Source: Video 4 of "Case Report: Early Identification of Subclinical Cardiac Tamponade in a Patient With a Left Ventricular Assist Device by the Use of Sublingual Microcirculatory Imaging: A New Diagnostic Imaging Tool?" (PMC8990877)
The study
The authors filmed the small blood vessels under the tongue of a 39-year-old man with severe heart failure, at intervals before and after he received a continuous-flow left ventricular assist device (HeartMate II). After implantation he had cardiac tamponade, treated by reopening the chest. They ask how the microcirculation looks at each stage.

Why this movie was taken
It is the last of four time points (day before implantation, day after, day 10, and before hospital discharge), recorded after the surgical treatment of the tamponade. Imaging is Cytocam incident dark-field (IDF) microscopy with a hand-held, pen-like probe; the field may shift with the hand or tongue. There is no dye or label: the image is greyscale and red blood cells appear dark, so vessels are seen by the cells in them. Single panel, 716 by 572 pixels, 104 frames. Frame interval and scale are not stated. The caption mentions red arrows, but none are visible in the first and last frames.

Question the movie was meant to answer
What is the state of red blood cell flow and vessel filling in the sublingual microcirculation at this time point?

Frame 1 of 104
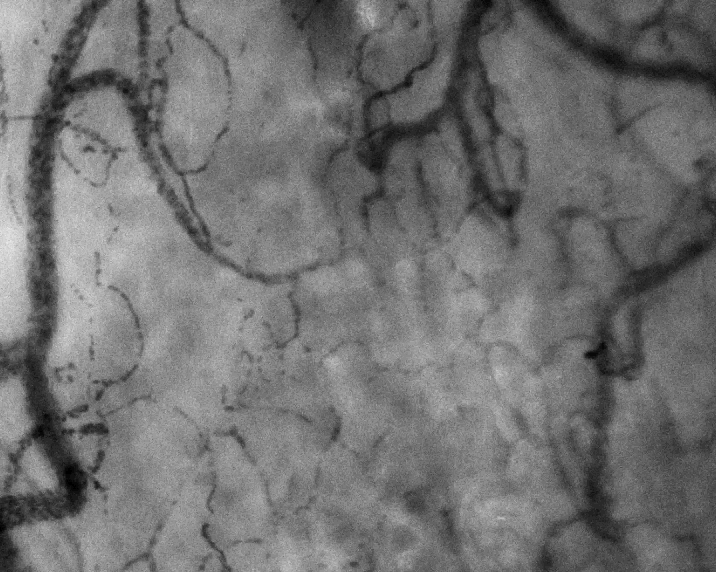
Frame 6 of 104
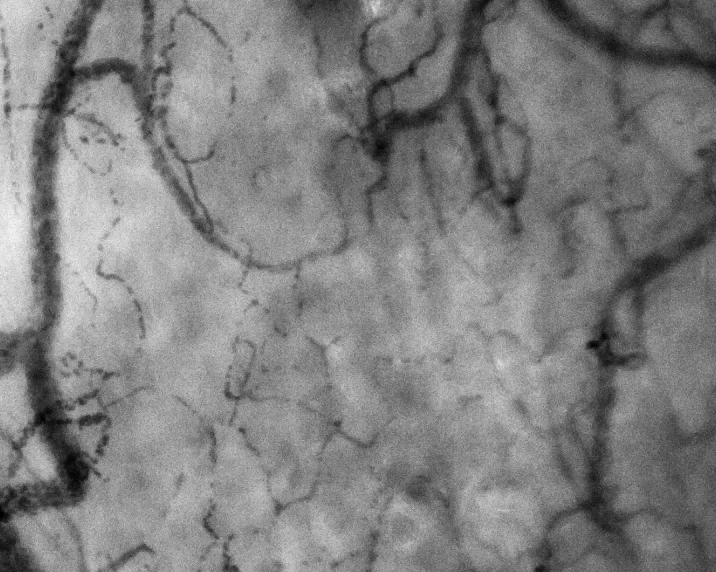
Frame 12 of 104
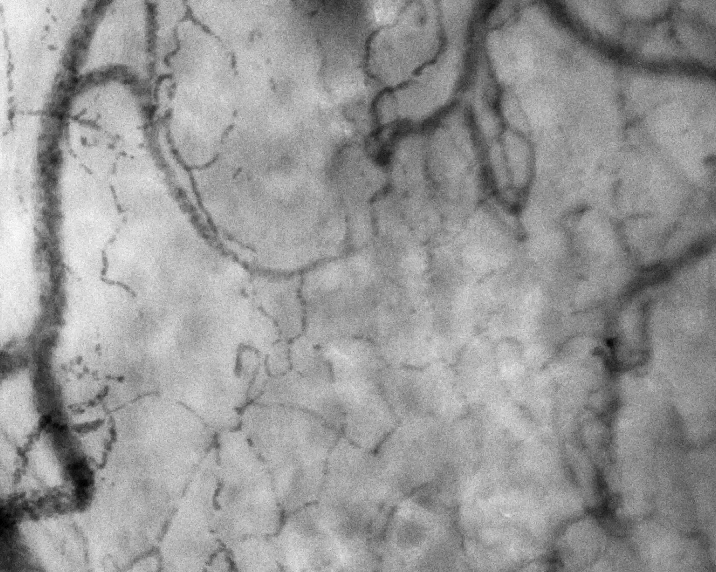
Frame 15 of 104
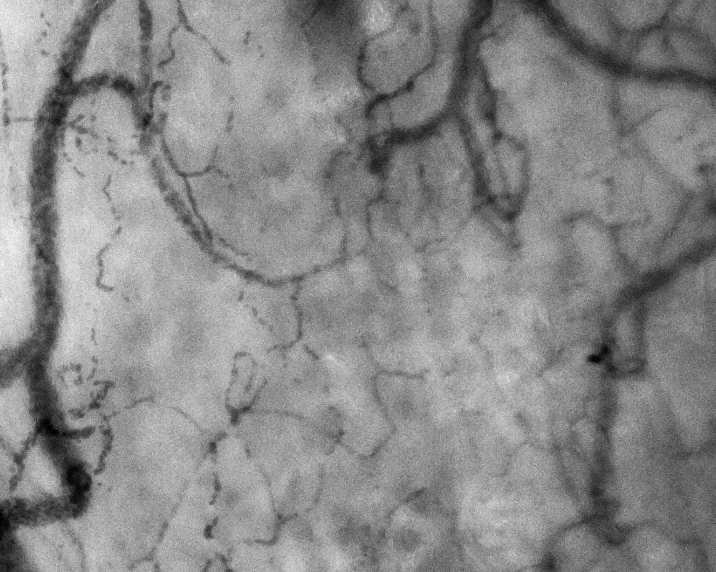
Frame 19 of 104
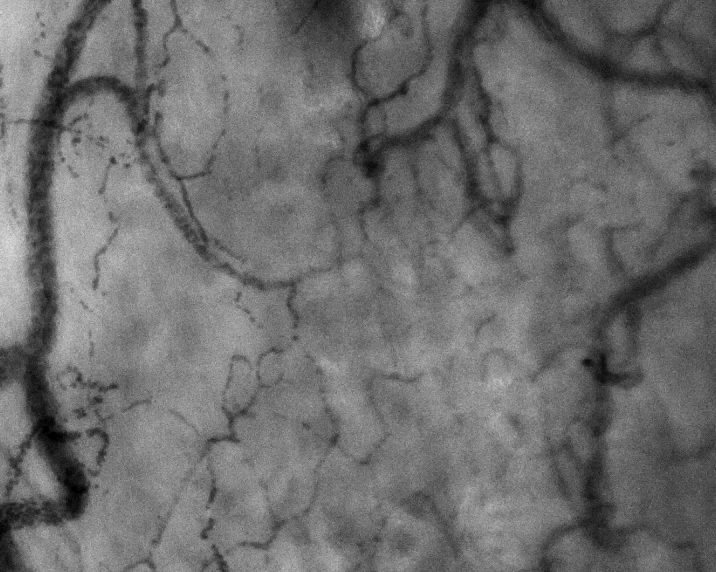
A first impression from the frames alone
A slow shared fluctuation that reverses one capillary while others slow. Seen (tracked in the notes): cells in the left side branch change direction near frames 10, 38, 46, 76 and 87. When they move away from the arch near frames 40 and 82, the second descending channel nearly stalls and the inner trunk-side capillary slows. Known: a cross-link with nearly equal pressure at its two ends is very sensitive to small pressure changes, while local cell partitioning need not synchronise separate channels. Inference: the branch acts as a natural pressure-difference gauge, reporting a slow oscillation of about 40 frames under a continuous-flow pump. Breathing, vasomotion, residual heart ejection or hand pressure could each drive it. Only about two cycles are seen, so coincidence remains possible.

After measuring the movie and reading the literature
One capillary reverses while its neighbour stalls
Under the tongue of a heart-pump patient, red cells in one small linking capillary changed direction five times, and a nearby capillary of the same mesh stalled in two of the three outward phases, but three phases do not prove a rhythm and slight probe or tongue movement may be the cause.

Red cells in one thin branch below the arc really do change direction. In the stabilised movie continuous tracks turn near frames 10, 38, 46, 79 and 87. Cells travel +32, -76, +10, -129 and +23 px in successive phases, while leftover image motion is at most 0.7 px. Matching between adjacent frames is 0.73 on the vessel and about 0.4 off it or with frames shuffled. The first reader's turning frames are right.

One channel of the same mesh almost stops in two of the three outward phases: 0.13 and 0.28 px per frame in frames 37-45 and 79-87, against 1.9-3.6 around them. In the first phase it only slows. The two velocities correlate at -0.71 over frames 1-90 (p 0.010, but 0.138 with free lag). The inner capillary slows in two phases and is fast in the first; this is not significant (p 0.10).

Whether anything is shared beyond the mesh is unresolved. Most other paths show no change in speed locked to the phases, but a slow cross-capillary at left, which runs to the mesh hub, correlates with the branch at 0.75.

No pressure was recorded, so the cause is inference. The simplest reading is a cross-link with nearly equal pressure at its ends: a small fall on the mesh side draws blood in from the arc and starves the neighbouring channel. Models predict such reversible links (PMC9270315).

The claim of a slow oscillation is not supported. Three outward phases give two intervals, about 36 and 41 frames. At an assumed 25 frames per second these match neither the heart rate recorded on day 10 nor vasomotion.

Movement is the leading suspected driver. The branch follows whole-field stretching at r 0.74, and stretch, shift and trend explain 75% of its variance; with these removed, its link to the stalled channel falls to -0.36 (p 0.31). In the middle phase stretching was below about 0.6% and the branch had slowed before the field jogged, but stretching still correlated at 0.58. Probe pressure is a known artefact (PMC2915944).

None of the three other movies shows a reversal, but one is too fast to resolve, one nearly static, and none shows these vessels. The paper describes normalised flow and plots a mean velocity only. What remains new is one human example, in one patient, of a known kind.

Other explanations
1) Registration or drift artefact for the reversal itself: under 2%; residual motion at most 0.7 px against 10-129 px excursions. 2) Aliasing: under 5% for the slow turning points, which are continuous tracks; fast inward phases (about 20-28, 65-75) remain uncertain. Drivers, as shares of 100%: 3) probe or tongue mechanics about 55%, evidence above; pressure artefact is a known handheld problem (PMC2915944). 4) Physiological wave (residual ejection, breathing) about 20%; at an assumed 25 frames/s the two intervals are 1.4-1.6 s, or 37-42 per minute, not 90 per minute (about 17 frames; that rate is from day 10) and fast for breathing; untested. 5) Local haematocrit-driven network fluctuation about 20%; fits a response confined to one mesh; untested. 6) Vasomotion near 0.1 Hz, under 5%; period too long. 7) Chance coincidence of branch and channel: about 10-15%, given 2 of 3 episodes and free-lag p 0.138.

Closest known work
Nearest, PMC9270315 (passages opened): a model in which a redundant vessel joining two branches can hold no flow or flow either way, is sensitive to small inlet changes, and can oscillate; it cites in vivo, in vitro and modelling reports of fluctuation, which I did not open. Same: cross-link motif and reversible direction. Differs: a model with tumour motivation. Left as new: only a human sublingual example in one patient. PMC2915944 (passages opened): handheld sublingual imaging, where probe pressure slows or stops venular flow and images drift; reversal of one link is not described in the passages read. PMC7571285 (passages opened): local against global flow changes in artificial networks; no flow reversal in the passages read. PMC6459831 (seen in search only, a check, not opened): sublingual capillary density in assist-device patients. Eight searches found no report of this reversal in a pump patient; they are not exhaustive and older physiology papers are poorly covered.

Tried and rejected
Registration artefact: rejected. Field-wide synchrony: not supported; the episode test on speed gives p 0.2-0.7 for 6 of 8 other paths and 0.10 for the inner capillary; only the mesh channel is significant, p 0.011 (eight tests, not corrected).
Measurements against my reading: (a) the cross-capillary segment at left also correlates with the branch, r 0.75, p 0.013, and its slow motion (about 1 px/frame) changes sign, though the speed test gives p 0.31, so coupling may reach beyond the mesh or this vessel, which runs to the mesh hub, may belong to it; (b) loop capillary r 0.50, p 0.16, not a clean negative; (c) the long left branch appears to slow at frames 36-40, but that stretch is nearly empty of cells, so I cannot tell; (d) sideways field shift correlates at -0.53, p 0.019, best lag 4; (e) strain still correlates at 0.58 in frames 23-60; (f) partial correlation -0.36, p 0.31; (g) free-lag tests not significant for any vessel pair. Drift alone in frames 25-76 correlates only weakly (-0.20, 0.29).
Dropped: a possible 20-frame beat; arc and trunk width, p 0.056 and 0.40; a fourth vessel that seemed to turn at frame 46, not confirmed by tracking; several low-contrast mesh paths and the fast descending capillary, which could not be tracked reliably.

